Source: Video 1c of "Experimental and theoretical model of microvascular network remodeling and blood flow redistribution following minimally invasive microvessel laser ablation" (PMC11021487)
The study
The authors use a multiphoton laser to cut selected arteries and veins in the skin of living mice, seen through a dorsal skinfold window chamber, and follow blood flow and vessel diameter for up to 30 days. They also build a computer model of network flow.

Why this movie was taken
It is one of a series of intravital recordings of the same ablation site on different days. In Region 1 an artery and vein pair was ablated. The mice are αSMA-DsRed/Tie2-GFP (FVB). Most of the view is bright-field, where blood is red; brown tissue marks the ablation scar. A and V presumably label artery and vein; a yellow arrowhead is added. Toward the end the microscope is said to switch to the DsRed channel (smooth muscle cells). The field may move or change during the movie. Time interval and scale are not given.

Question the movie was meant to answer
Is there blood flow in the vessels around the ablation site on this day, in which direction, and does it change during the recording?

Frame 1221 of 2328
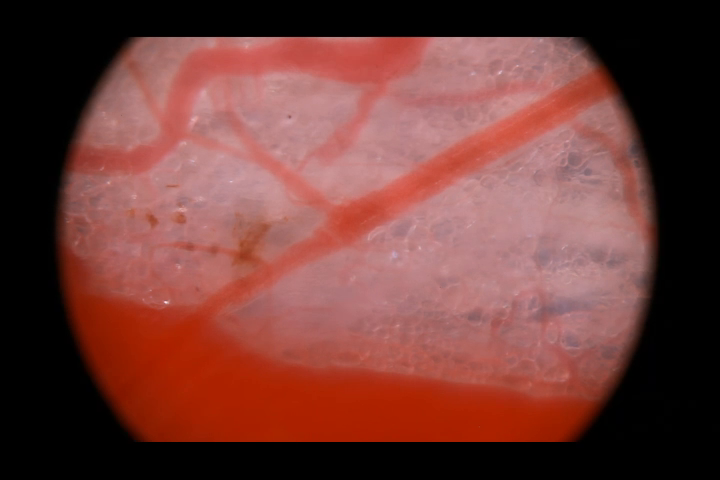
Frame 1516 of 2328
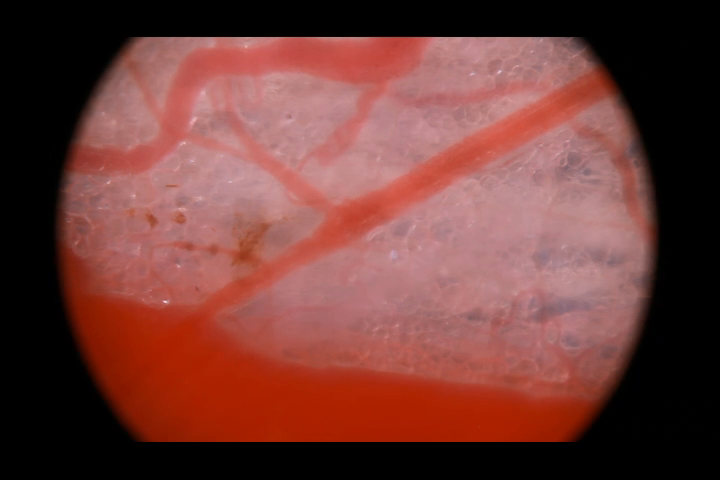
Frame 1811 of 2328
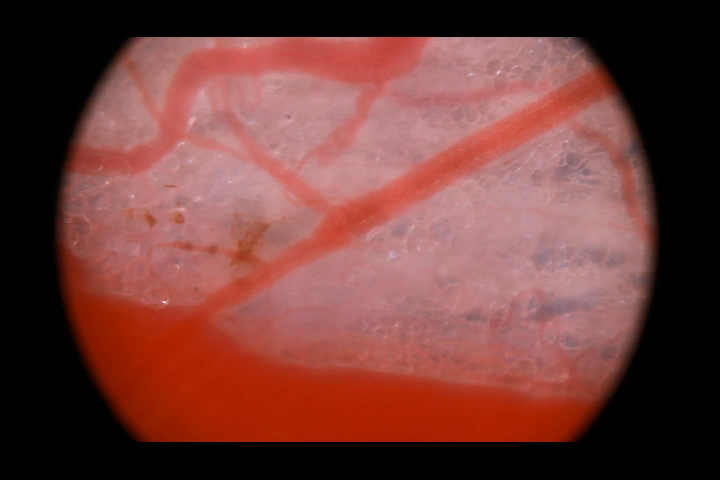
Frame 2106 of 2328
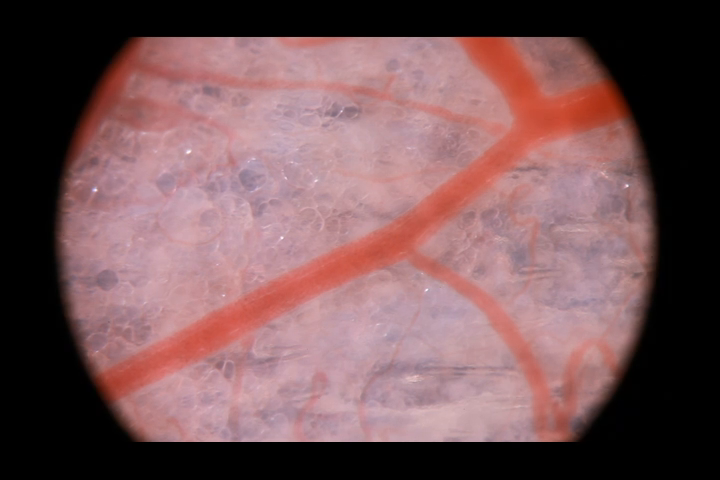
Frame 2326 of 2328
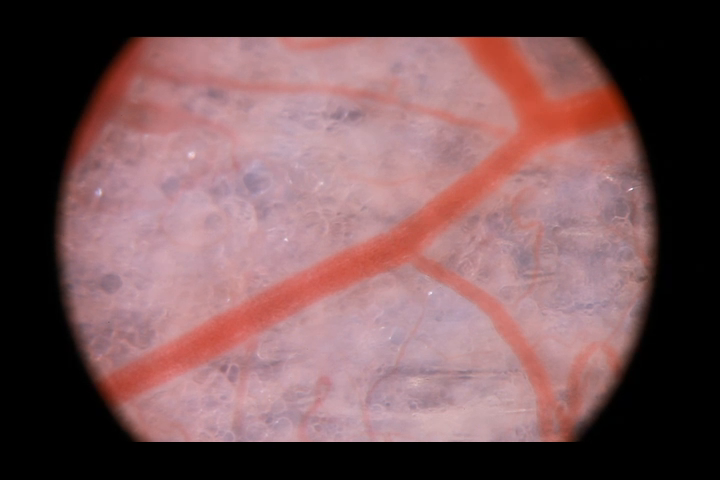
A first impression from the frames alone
The arterial watershed spreads outward from the side-branch junction to become a long, nearly stagnant segment. Early after the gap the streams meet at the side branch. By about 1861 the backward stream has nearly stopped, and from about 2013 the visible stretch between the scar side and the fork's branch creeps outward, back, then outward again by less than one to about one artery width. Fork blood meanwhile still moves into the first branch below it. The stagnation zone has therefore shifted along the artery, leaving a full-calibre artery with hardly any net flow. Theory expects such null segments between matched sources; seeing one form and swing in a healing artery on this scale is unusual. The two sites are not in view together, so the link is partly inferred.

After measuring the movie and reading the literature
Artery between two feeds stalls as supply switches
In one healing mouse skin artery, a side branch gradually came to be fed by the reconnected artery instead of backward from the far end, and the stretch between the two supplies slowed to a near stop and rocked back and forth by less than one vessel width.

Limits first: this is one vessel in one recording of one mouse. No pressure was measured, flow in the side branch could not be tracked, and the two ends of the artery were never seen together. What is seen is flow; the cause is inferred.

When a cut artery reconnects, tissue beyond it may already be living on blood arriving backward from neighbours. After the three-minute gap, blood creeps forward through the reconnected neck while blood from the fork runs backward to the same side branch. Distal flow is backward in 24 of 24 windows and neck flow forward in 23 of 24. The neck stalls near frames 1137-1177, then rises to nearly 3 px per frame, as backward flow falls from about 2 to 0.6 and close to zero by 1841-1865. The stop did not last: during the pan, flow went backward again before halting by about 1989. In the fork view, blood moved outward 6 px, back 16 and outward about 20, less than the 31-px width, against 0.9 px in control tissue. Fork blood kept running toward the first branch. The observation stands, with swings rather than one step.

The interpretation needs rewording. In a tube without sizeable branches flow is the same throughout, so a stagnant zone does not spread along it; the whole stretch stalls when its ends balance. Supporting this, neck and distal velocities change together (r=0.96 in 23 windows; 0.70 for step changes). Estimated total side-branch inflow varies 8-11%, against 77% and 36-37% for its two parts, and below every time-shifted pairing (18% or more). But it is not constant: it falls 6-14%, and the result depends on the width ratio. The neck share ends at 56-63%, not the 71% I first calculated. The neck did not visibly widen; the side branch perhaps did, by 1 px. A general pressure fall would not speed up the neck. Why the balance moved is unknown.

Repeats are weak: none of four other movies opened shows the full course, and day 20 agrees partly. Day 30 was untrackable.

The source states the essence: opposing collateral pressure, stagnation and oscillation on day 20, sluggish then retrograde flow on day 23. It does not mention the neck's recovery, and Figs 1, 2, 5, 6, 7 and 9 plot no such time course. Outside it, PMC6695737 describes near-zero to-and-fro flow as normal in brain collaterals. What is left is a measured example of known physics in a reconnecting skin artery. Wide-field recording with pressure or tone manipulation would decide what moved the balance.

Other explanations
Systemic pressure fall: the neck speeds up about fivefold while backward flow falls, and fork inflow continues, which opposes it. No pressure record. About 0.05.

Visible dilation of the neck: tested; neck width is flat (18.7 to 18.4 px between halves, CV 2%), distal width also (30.4 to 30.6). So not at the measured point; a tight site hidden at the scar or over the vein, or tone further upstream, is untested.

Side-branch dilation: about 8% widening late (1 px, could be focus). It cannot by itself make distal flow fall while neck flow rises, but may contribute. About 0.1.

Drift, focus or pan artefact: tissue control 0.9 px at most; masked and unmasked registration agree within 0.6 px. Two jolts (about 1010-1045 and 1400-1440) do not explain the trend. About 0.02.

Aliasing at 4-frame sampling: unlikely for slow flow (successive-sample correlation 0.69 or more); late neck speeds are the least secure. About 0.05 for the main claim.

Vasomotion rocking without a supply shift: may add to the swings, does not give the trend. About 0.1.

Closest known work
PMC11021487 (source, opened): same vessel; stagnation and oscillation from opposing collateral pressure in a caption. Left as new: the measured time course within day 23, including recovery of forward neck flow.
PMC6695737 (nearest outside paper opened, passages): native mouse brain collaterals show no flow or very low to-and-fro flow, about 1-10 cycles per minute, averaging zero because there is little pressure drop between trees. Same phenomenon and physics; differs in being uninjured pial collaterals, without a switch of supply.
PMC9270315 (abstract opening only): theory that a redundant vessel joining two branches favours oscillation.
PMC7067739 (abstract opening only): pial collateral flow after occlusion.
PMC10775362 (preprint of the source, not opened).

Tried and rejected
Flow before the gap (frames 1-393): no trackable texture. Direct flow in the side branch and in the branch below the fork: no trackable streaks. My first figures of 71% final neck share and 10% CV with coarse 0.25 px/frame steps are replaced by sub-pixel, time-varying-width values. Strict constancy of the total: rejected, it declines. Day 20 segment between branch and fork: correlation locks at zero on fixed texture, so stall and untrackable flow cannot be told apart. Day 20 lower artery gives unequal speeds along its length, against one-tube conservation; line placement or an unseen branch is possible but unproved. Day 30: untrackable.

